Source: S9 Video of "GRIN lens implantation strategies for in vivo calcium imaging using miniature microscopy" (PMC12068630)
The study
A surgical protocol for implanting GRIN relay lenses (thin glass rods that carry an image from deep tissue) in mouse brain, so that neurons can be filmed with a head-mounted one-photon miniature microscope during free behaviour.

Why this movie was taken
It is the raw example of imaging two different brain regions at once with MiniXL, a large-field miniature microscope. One 0.5 mm diameter lens sits in the medial prefrontal cortex (mPFC; 6.1 mm long) and another in the nucleus accumbens (NAc; 8.4 mm long) of the same hemisphere. Neurons carry a genetically encoded calcium indicator; greyscale brightness reports its fluorescence, which rises with calcium. The two bright discs are the views through the two lenses; the text does not say which disc is which region. The video is described as raw. No clock or scale bar is printed, the frame interval is not stated, and about half of the 1000 frames are repeats.

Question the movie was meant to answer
What can be seen through each of the two lenses when they are filmed together, and does fluorescence change over time in either one?

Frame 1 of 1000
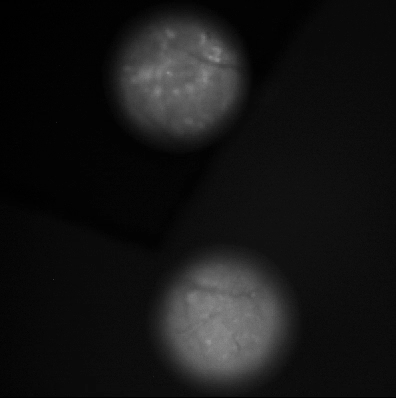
Neurons in two connected forebrain regions, the mPFC and the NAc, are being watched together in one mouse hemisphere. From other work, mPFC pyramidal neurons send excitatory axons to the NAc, where most neurons are inhibitory medium spiny cells that fire sparsely. When a neuron fires, calcium enters through voltage-gated channels, the indicator binds it and brightens, and the signal then fades over hundreds of milliseconds to seconds as calcium is cleared. The recording asks whether such changes can be followed in both regions at once.

At the start, the two tissues look different. In one, a dozen or so bright spots, probably cell bodies, stand out from a diffuse glow, with a tight cluster beside a dark vessel. In the other, the glow is stronger and more even, with only a few faint spots between fine, branching vessels. Blood vessels appear dark because their lumen holds no indicator and haemoglobin absorbs light. The glow probably sums neuropil and out-of-focus cells, which one-photon imaging cannot reject, so it can hide weak cells.

One frame cannot separate firing from high resting calcium or strong indicator expression; only brightening and fading over time can. Nor does it reveal which region is which.

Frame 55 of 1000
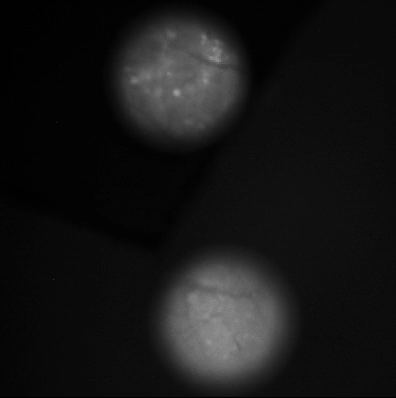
Individual neurons in the spot-rich region are now changing calcium independently. One cell near the middle, faint at the start, brightens within the first few dozen frames and stays bright, while neighbours in the same row dim. Another cell near the edge of the view lights up later, and the cluster beside the vessel changes its pattern, with more of its spots bright. Because nearby cells move in opposite directions while the vessel stays sharp and in place, a lamp or focus change is a poor explanation. Probably the brightening cells fired bursts, with repeated calcium entry outpacing clearance, while the dimming cells were recovering from earlier activity. The diffuse glow around them also falls by 1–2%, which could mean less neuropil activity or some bleaching.

In the other region, the glow does the opposite: it rises by about 4% across the whole view, most of it just before the end. A brighter lamp would lift both views, so this is probably a brief wave of activity shared by neuropil and out-of-focus cells, although a change in blood volume could contribute. One small cell at the end of the large vessel fades early, perhaps as its calcium decays, and another further inside the view brightens weakly and briefly around midway.

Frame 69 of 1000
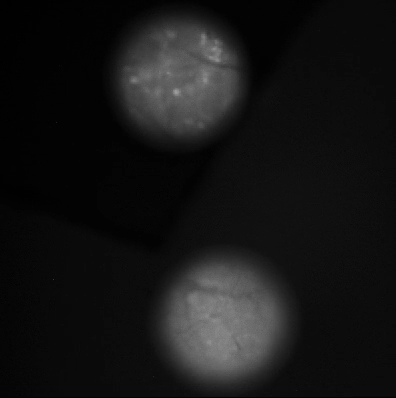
The diffuse signal in the spot-poor region now falls back by about 3%, almost evenly, so the rise just before was a short wave rather than a lasting change. A fall shared across the whole view is not one cell's calcium decaying. It probably reflects subsiding activity in the summed neuropil and out-of-focus cells, although blood volume could do the same. The spot-rich glow hardly changes, by about half a percent, so a lamp change is unlikely. One small cell beside the inner branching vessel does brighten a little against the falling glow and stays visible, probably because it has fired.

In the spot-rich region, one small spot near the margin farthest from the cluster brightens about midway and stays visible, and one cluster member strengthens, probably because those cells have fired. The bright middle cell reaches its peak and holds close to it, so either it keeps firing or its calcium clears slowly; the unknown frame interval prevents choosing between them.

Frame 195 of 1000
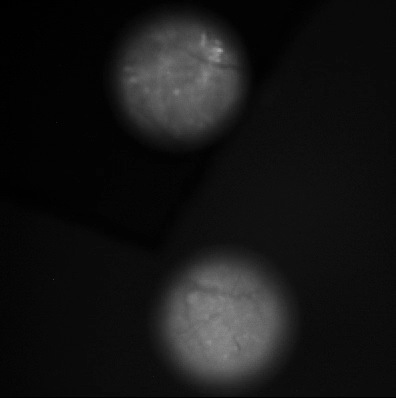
Calcium is now falling in many of the neurons that were bright in the spot-rich region. The middle cell dims gradually to less than half, the pair near the margin opposite the cluster fades almost into the background, and the cells at two other edges weaken as well, one of them only after brightening for about the first 50 frames. Probably these cells have stopped or slowed firing, so pumps and exchangers remove calcium faster than it enters and the indicator releases what it had bound. The middle cell's earlier plateau was therefore not simply a fixed expression level.

Bleaching or defocus alone does not fit, because one spot in the vessel-side cluster brightens through the whole interval and becomes the brightest cell in view, while two of its neighbours peak around frames 100–120 and then dim. Activity seems to be shifting between cells.

In the spot-poor region, two small cells brighten briefly late on, one near the margin and a weaker one beside the inner branching vessel. Both rise within about a dozen frames, peak near 180, and are already fading at the end. A quick local rise followed by a slower fall is what a short burst of firing would give. The cell that was visible beside the inner vessel at the start has sunk back into the glow.

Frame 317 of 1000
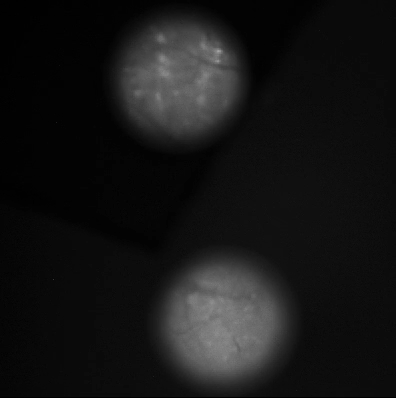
A new set of neurons in the spot-rich region is becoming active as the previous set falls quiet. Several cells that were lost in the glow brighten one after another: first an elongated signal beside the middle cell, then a cell on the middle cell's other side, and last a file of cells on the side away from the cluster, strongest at the end, with another near the far margin. One end of the elongated signal has already dimmed by then while its other end keeps rising, so it probably contains two cells. Meanwhile the middle cell keeps dimming and the earlier bright cell near the far margin fades.

These staggered onsets suggest cells recruited separately, perhaps by different inputs as behaviour changes, rather than one synchronous burst. Their near-invisibility beforehand shows that counting cells from a single frame misses quiet ones. The vessel-side cluster stays bright but resolves into smaller spots, because some of its members have dimmed.

In the spot-poor region, one small cell a short way inward from the end of the large vessel gives two brief transients, early and again at the very end. Another, in the tissue below the inner branching vessel, gives one between them, and a spot at the vessel's end begins to rise last. All are weak against the glow, but each is local and short, so several neurons there are firing in brief, separate bouts.

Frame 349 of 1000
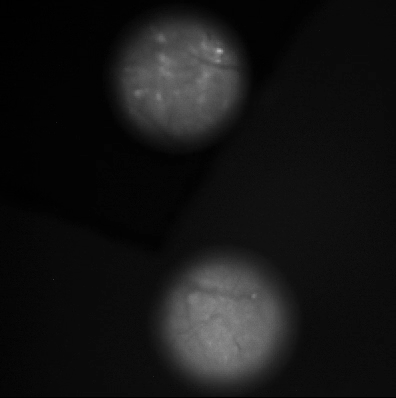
A neuron in the spot-poor region now gives that region's strongest calcium rise so far. The small spot at the end of the large vessel, barely above the glow before, brightens until shortly before the end and stays bright, while the vessels keep their place. A local rise against a slightly falling surround fits one cell firing better than a focus or lamp change. The cell a short way inward from it fades over the same frames, probably as calcium from its latest burst is cleared, and one near the inner vessels brightens weakly late. Activity there is thus spread over several cells firing at different moments; the strong glow, or weak labelling, keeps most of it faint.

In the spot-rich region, activity shifts again. The file of cells that was strongest before dims gradually, and cells on the far side of the vessel from the cluster sink into the haze, probably as firing slows and calcium is cleared. Meanwhile the brightest cluster member strengthens further and a cell near the opposite margin brightens a little more. Rises in both regions overlap, but a single coincidence cannot show that one drives the other.

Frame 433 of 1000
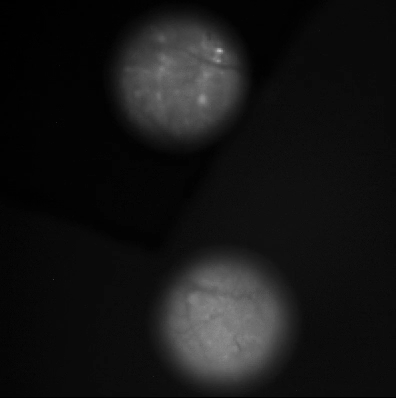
A neuron on the far side of the vessel from the cluster has now risen from the haze to become one of the brightest cells in the spot-rich region. It is barely visible for the first third of the interval, then rises quickly and stays bright to the end, so calcium entry probably still matches or outpaces clearance. The same site was brighter before it sank into the haze, so this is probably a repeat bout by one cell. The broad, soft edge of its signal suggests a cell body slightly out of focus. Meanwhile the cell near the opposite margin fades steadily and its neighbour more weakly. In the cluster, the brightest member peaks around frame 400 and then eases, while the one beside it, nearer the vessel, strengthens slightly. Activity is thus still passing between individual cells.

In the spot-poor region, the cell at the end of the large vessel fades through the interval, to about half by frame 375–390 and nearly into the glow by the end, while the vessels stay in place. It has now both risen and fallen, which strengthens the case for a real calcium transient. Two other cells respond as it fades: a small one toward the opposite side peaks near 381 and drops to half within about 20 frames, and one at the margin brightens weakly and lingers.

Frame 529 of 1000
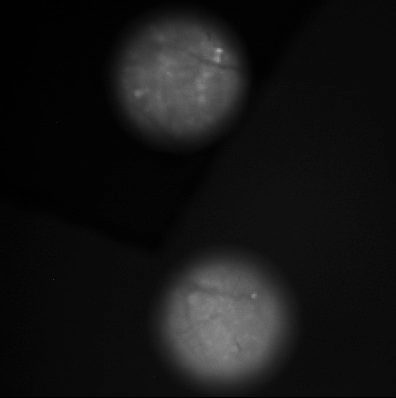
A neuron in the spot-poor region now fires strongly enough to stand clearly above the glow. The cell at the end of the large vessel, the same site that rose and faded earlier, is lost in the glow for the first half of the interval, then brightens from about frame 490 and is still rising at the end. A repeat rise at one site, with the vessels fixed, supports intermittent firing by a single neuron. Its sharp outline suggests that it lies near focus, so nearby cells may look weaker partly because they are deeper. Before it rises, a much fainter cell near the opposite margin gives a transient that peaks near 463.

In the spot-rich region, the bright cell beyond the vessel dims steadily, probably because firing slows and calcium is cleared. The cell between it and the vessel brightens as it fades, peaks past midway, then weakens. A cell at the opposite margin rises early and stays bright, while others nearby sink into the haze. In the cluster, the member nearer the vessel strengthens as its brighter neighbour weakens through the interval. These staggered, opposed changes again point to separate recruitment.

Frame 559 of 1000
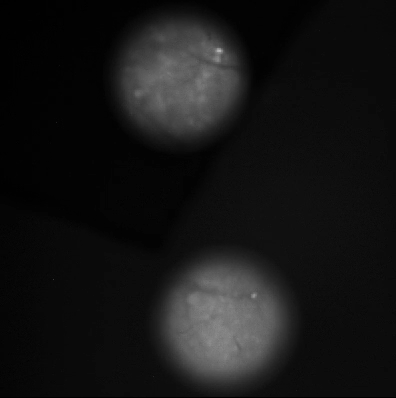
The diffuse signal in the spot-rich region now rises by about 3% while several neurons within it lose calcium. The bright cell at the margin opposite the cluster fades gradually, and the row beyond the vessel weakens, so these cells have probably slowed their firing and are clearing calcium. In the cluster, the balance reverses: the member nearer the vessel dims, while its neighbour strengthens again. A small spot near the vessel-free edge emerges faintly, and another appears between the vessel and the middle, probably weakly active cells.

The haze strengthens most in one broad patch on the side away from the cluster, making the remaining spots harder to separate. Probably many neurites and out-of-focus cells became more active together; the vessel stays almost as distinct, so a focus shift is a weaker explanation.

In the spot-poor region, the cell at the end of the large vessel keeps brightening and reaches its peak near the end. Continued firing probably resupplies calcium faster than it is cleared. Its glow also rises, by about 2%, and two much weaker cells, one near the short curved vessel's far side and one toward the opposite margin, begin to brighten, so this cell is the brightest active one but not the only one.

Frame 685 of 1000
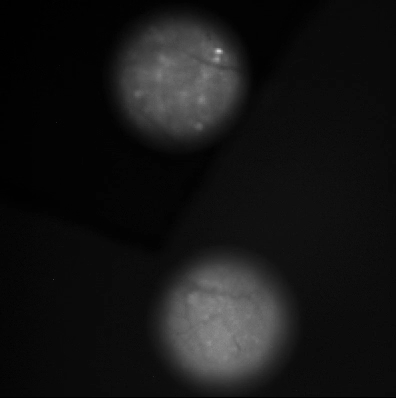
The neuron in the spot-poor region now completes a second calcium transient. The cell at the end of the large vessel falls to half in about 50 frames and is close to the glow by the end, while the vessels stay in place. Two rises and two falls at one site make intermittent firing followed by calcium clearance the likeliest reading. As it fades, at least five fainter cells give short transients of their own, staggered from about frame 571 to the end, one of them twice. Each falls to half in about 20 frames, faster than the bright cell, which has probably fired for longer. The glow also swells briefly near the start and subsides.

In the spot-rich region, a fresh sequence of neurons is recruited. A diffuse patch between the middle and the vessel-free edge flares first and fades quickly. A cell beyond the vessel then rises, peaks near the middle of the interval and declines slowly, as two cells on the side away from the cluster emerge and weaken. Last, a cell near the vessel-free edge appears and stays visible. The slow declines could be tapering firing or slow clearance. The brightest cluster member climbs to a new peak just past midway and then eases, so its signal is not simply a fixed baseline.

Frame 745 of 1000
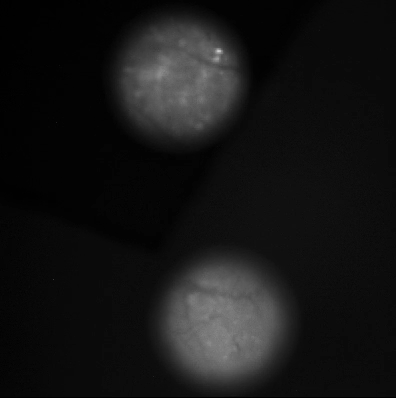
Neurons and neurites on the side of the spot-rich region away from the cluster are now becoming active together. From about midway, a broad, soft band of fluorescence builds there, reaching from the margin to the two diffuse cells nearest it, and is strongest at the end. Its blurred shape, wider than one cell body, suggests several out-of-focus cells or a patch of neuropil sharing input. A lamp change would not brighten one patch selectively while neighbours fall.

Meanwhile the cell at that margin, the one beyond the vessel and the late-appearing one near the vessel-free edge all dim gradually, probably as firing slows and calcium is cleared. A soft cell near the middle brightens. A small, previously hidden cell emerges on the cluster's side of the vessel, farther along it. The brightest cluster member dips and partly recovers, so it too is changing calcium, though on a high floor.

In the spot-poor region, the intermittently active cell at the vessel's end stays silent, but two other cells among the inner vessels brighten together near frame 705–710 and drop to half about 20 frames later. Firing there has passed to different neurons, too briefly to be seen at either end of the interval.

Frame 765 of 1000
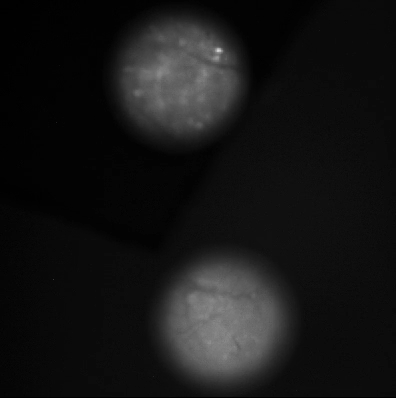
Activity in the spot-rich region now shows in separate neurons as well as in the shared, diffuse signal. The broad band on the side away from the cluster weakens slightly at its inner end, so some of the neurites or out-of-focus cells behind it are probably less active. Meanwhile a compact cell near the same margin brightens steadily, and a diffuse patch between the middle and the vessel-free edge flares again where it flared before, probably because those cells have begun firing. A second small cell becomes distinct beside the one near the vessel-free edge, and faint cells on the cluster's side of the vessel strengthen. The tissue shifts very slightly, so a small focus change may help reveal these last cells, but it does not easily explain the staggered rises. The cluster's brightest member strengthens a little.

In the spot-poor region, a faint spot reappears at the end of the large vessel only at the very end. This may be the start of a third transient in the intermittently active cell, but it is still too weak to be sure. At the same time the glow brightens locally beneath the large vessel, with two small cells in it beginning to rise.

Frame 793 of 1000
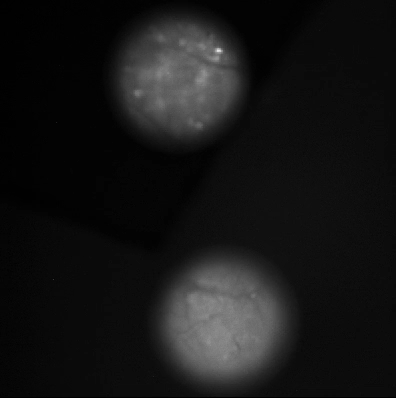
The intermittently active neuron in the spot-poor region is now in a third calcium rise. The signal at the end of the large vessel strengthens until about frame 783 and then begins to ease, confirming the tentative start noted earlier. Three rises at one site, with the vessels in place, make repeated bouts of firing by one cell the best explanation. Other cells now rise too: two beneath the large vessel peak at 773 and 783 and start to fade, and one toward the far margin and another just beside the intermittent cell brighten last. Near the end the whole glow swells, more than in the spot-rich view, so probably many neurites and unresolved cells have become active together.

In the spot-rich region, activity moves toward the vessel. From about midway, a soft, elongated signal just beyond the vessel from the cluster brightens and stays bright, probably one or two slightly defocused cells taking in calcium. Several cells in the row on the cluster's side also become more distinct. Meanwhile the diffuse band on the opposite side keeps weakening, probably as calcium is cleared. These opposed changes argue against a lamp change, although thinning haze may help expose the row. The compact cell at the far margin strengthens further.

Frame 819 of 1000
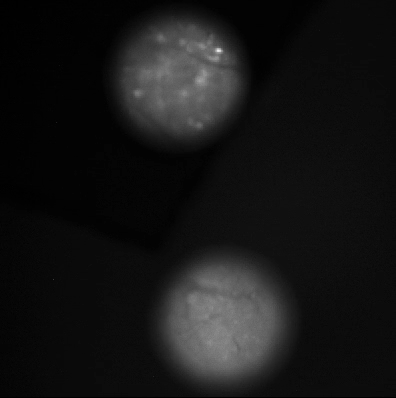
The intermittently active neuron in the spot-poor region is now ending its third calcium transient. Its spot at the end of the large vessel weakens through the interval to about half its peak, while the vessels hold their place. Firing has probably slowed or stopped, so clearance outpaces calcium entry. The surrounding glow, after peaking near frame 797, also falls by about 3%, but the spot loses its contrast against it, so a general dimming is not enough to explain the fade. A fainter cell just beside it peaks near 801 and then declines as well, and one beneath the large vessel is also fading, so a shared bout of activity is winding down.

In the spot-rich region, a compact cell near the middle emerges from the haze around midway and stays visible, probably newly recruited. The soft signal just beyond the vessel from the cluster also strengthens, mostly at its end away from the vessel, suggesting that one of two adjacent cells is driving the rise. Diffuse patches on the opposite side fade. Cells in the row by the cluster brighten to different degrees; thinning haze could explain part of that without new firing.

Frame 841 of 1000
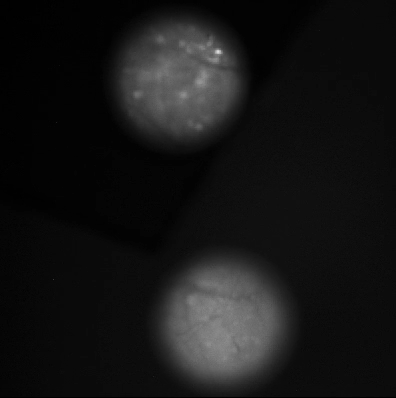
The compact neuron near the middle of the spot-rich region is still accumulating calcium. Faint when it emerged, it strengthens gradually and is clearest at the end, so it has probably kept firing, with entry outpacing clearance. One member of the cluster, on its side away from the vessel, rises as well. The cell at the margin opposite the cluster weakens slightly, as do the soft pair beyond the vessel and several other cells in the row by the cluster, probably as firing slows and calcium is cleared. Both tissues slide slightly together, as when the head or implant moves, but the vessels stay equally distinct, so defocus explains little of this. The brightest cluster member and the pair near the vessel-free edge change little.

In the spot-poor region, the intermittently active neuron fades further toward the background after its third transient, and no neighbour gives a convincing rise. The rest of the region is briefly quiet.

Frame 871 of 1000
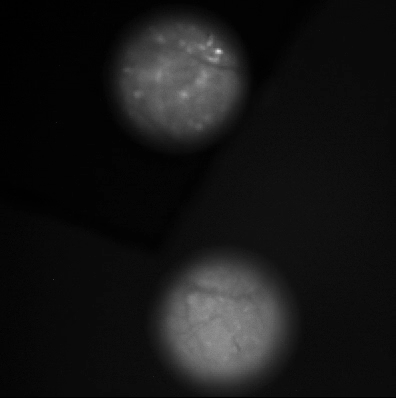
Neurons in the spot-poor region now become active in their largest shared wave so far. The glow there rises by about 3–4%, while the spot-rich glow changes by less than 1%, so a lamp change is unlikely; probably neuropil and many unresolved cells are active together. Individual cells join at different moments: a small spot near the short curved vessel brightens within about a dozen frames, is clearest near 859 and is already fading, another toward the opposite side peaks slightly earlier, and the cell a short way inward from the large vessel's end fires again at the end. The cell at the vessel's end itself stays quiet, so the wave does not include every neuron.

In the spot-rich region, a small cell at the margin opposite the cluster emerges by about midway, and an elongated signal sharpens within the nearby diffuse patch, so a soma or process there has probably taken in calcium where only blurred signal showed before. The compact middle cell stays bright and two cluster members strengthen. Meanwhile the pair near the vessel-free edge fades gradually, and the soft pair beyond the vessel weakens at its end away from the vessel, probably as firing slows and clearance wins.

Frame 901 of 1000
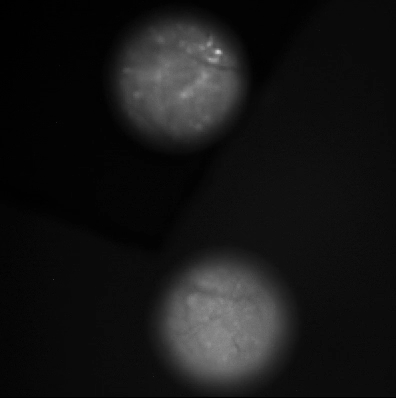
Neurons between the compact middle cell and the soft pair beyond the vessel are now becoming active in the spot-rich region. Signal fills the gap between them, mainly in the second half, until they form a nearly continuous chain. This is probably one or more slightly defocused cells, or a stretch of neurites, taking in calcium; one-photon blur cannot show whether the parts are physically joined. Meanwhile the elongated signal in the patch on the side away from the cluster fades, as does the compact cell near that margin, probably because firing slows and calcium is cleared.

In the spot-poor region, the shared glow peaks near frame 875 and starts to subside, and the cells by the short curved vessel and inward from the large vessel's end fade with it. Others take over: one beneath the large vessel peaks near 881, one beyond that vessel flares abruptly at the end, and one on the other side of the short curved vessel begins to brighten. A focus shift would not make one cell appear within about ten frames while others fade and the vessels stay nearly as distinct, so these are probably separate neurons firing in turn.

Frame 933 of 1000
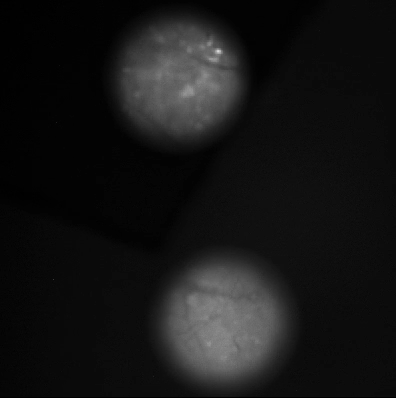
Calcium is now shifting along the chain of neurons in the spot-rich region. The tissue just beside the compact middle cell brightens and stays bright, so the narrow cell-sized signal becomes a broader, angular patch, while the link toward the soft pair weakens. The chain was therefore probably made of separately active cells or neurites rather than one continuous active process, and a neighbour of the middle cell has now begun firing. A diffuse patch between the pair and the nearest margin also strengthens late. The compact cell at the opposite margin keeps fading, probably as calcium is cleared.

In the spot-poor region, the shared wave ends, the glow falling by about 3%. The cell beyond the large vessel peaks early and then declines over a few dozen frames, and the one by the short curved vessel peaks near 915 and stays visible. A quick rise with a slower fall, at different times in the two cells, fits two bursts of firing better than a change of focus. Two or three other faint cells brighten toward the end, so individual neurons keep firing after the glow has subsided.

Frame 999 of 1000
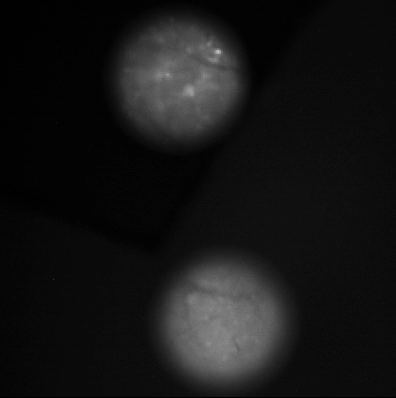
Two neighbouring signals in the spot-rich region are now rising within the diffuse patch on the side away from the cluster. A small, sharp spot emerges around midway and strengthens, and a softer one beside it is clearest at the end, so one or two cells there have probably begun firing. Meanwhile the angular patch at the middle narrows, but onto the newer neighbour: the compact cell that started it fades while the neighbour keeps brightening. The compact cell near the opposite margin nearly disappears and the pair near the vessel-free edge fades, probably as calcium is cleared. The cluster and its row weaken, though slight softening of the vessels means defocus may contribute.

In the spot-poor region, the cell by the short curved vessel fades back into the glow, completing its transient. The cell at the end of the large vessel rises weakly a fourth time near 963 and fades, and a cell near the opposite margin brightens last, where one fired earlier.

Across the movie, both regions show many staggered calcium transients: large and slow ones in one, and mostly small, short ones hidden under strong glow in the other. Whether that contrast reflects cell type, firing, labelling or optical background remains open, as does which region is mPFC.

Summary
Neurons in two forebrain regions carry a calcium indicator that brightens when firing admits calcium and fades as pumps and exchangers clear it. Frame numbers are the only clock here, since the frame interval is unknown.

In the spot-rich region, active cells keep changing. Several neurons brighten by frame 55 and many fade by 195, as one cluster member becomes the brightest in view. New cells appear one after another by 317. Further sets rise across 433–685, some at sites that had been active before, followed by a broad diffuse signal at 745. A compact middle cell strengthens by 841, a neighbouring chain by 901, and two new signals by 999.

In the spot-poor region, strong glow hides most cells, but at least two dozen cell-sized sites give transients, most of them weak and brief. The brightest, at the end of the large vessel, peaks near 343, 553 and 783, with a weak fourth rise near 963. Others fire once or a few times, for example near 183, 217, 315, 705, 859 and 905. The glow itself swells several times, most strongly near 875.

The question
Fluorescence changes over time through both lenses. The spot-rich view shows many cell-sized signals, diffuse glow and a vessel, with neighbours changing in opposite directions (compare frames 1, 349, 685, 841 and 999), which a lamp change cannot explain. The spot-poor view shows branching vessels, strong even glow and small cells that are mostly visible only while they fire. The two views also differ in tempo: typical transients rise to half in about 12 frames and fall to half in about 24 in the spot-poor view, against about 32 and 50 in the spot-rich one.

Without background correction or frame timing, firing rates and decay times in seconds cannot be measured. The movie does not show which region is mPFC. The brief transients under strong glow resemble the paper's single-region NAc movie more than its prefrontal ones, so the spot-poor view is probably NAc, but that is a guess because frame rates may differ between movies. Nor does it show whether one region influences the other.

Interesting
1. Part of the opening pattern returns. A sharp spot beside a diffuse patch appears at the same place in frames 1 and 999, but both also come and go in between, the spot being visible near 349 and 485. The bright middle neuron at the end is not the opening one; it lies about two cell widths away and was only weakly visible in frame 1. Repeated activity of some cells is likely; return of a whole group is not shown. Motion-corrected traces aligned to behaviour, with repeated sessions, would test this.

2. One cluster neuron is the brightest cell from about 195 to the end, yet it waxes and wanes, with peaks near 229, 400, 640 and 815 and troughs near 317, 529 and 731. Repeated firing on a high floor is likely; the floor could reflect slow clearance, overfilled indicator, poor cell health or overlapping cells. Two-photon imaging and later histology could help.

3. The spot-poor glow swells by about 3–6% and subsides within tens of frames. Near 55, 205 and 875 the spot-rich glow changes by less than 1%, so lamp drift is unlikely. Shared neuropil activity is the likeliest cause; in dorsal striatum, neuropil of cholinergic interneurons reports their collective spiking (PMC6338468). Blood volume could contribute. Calcium-independent excitation and axon-targeted indicator would separate these.

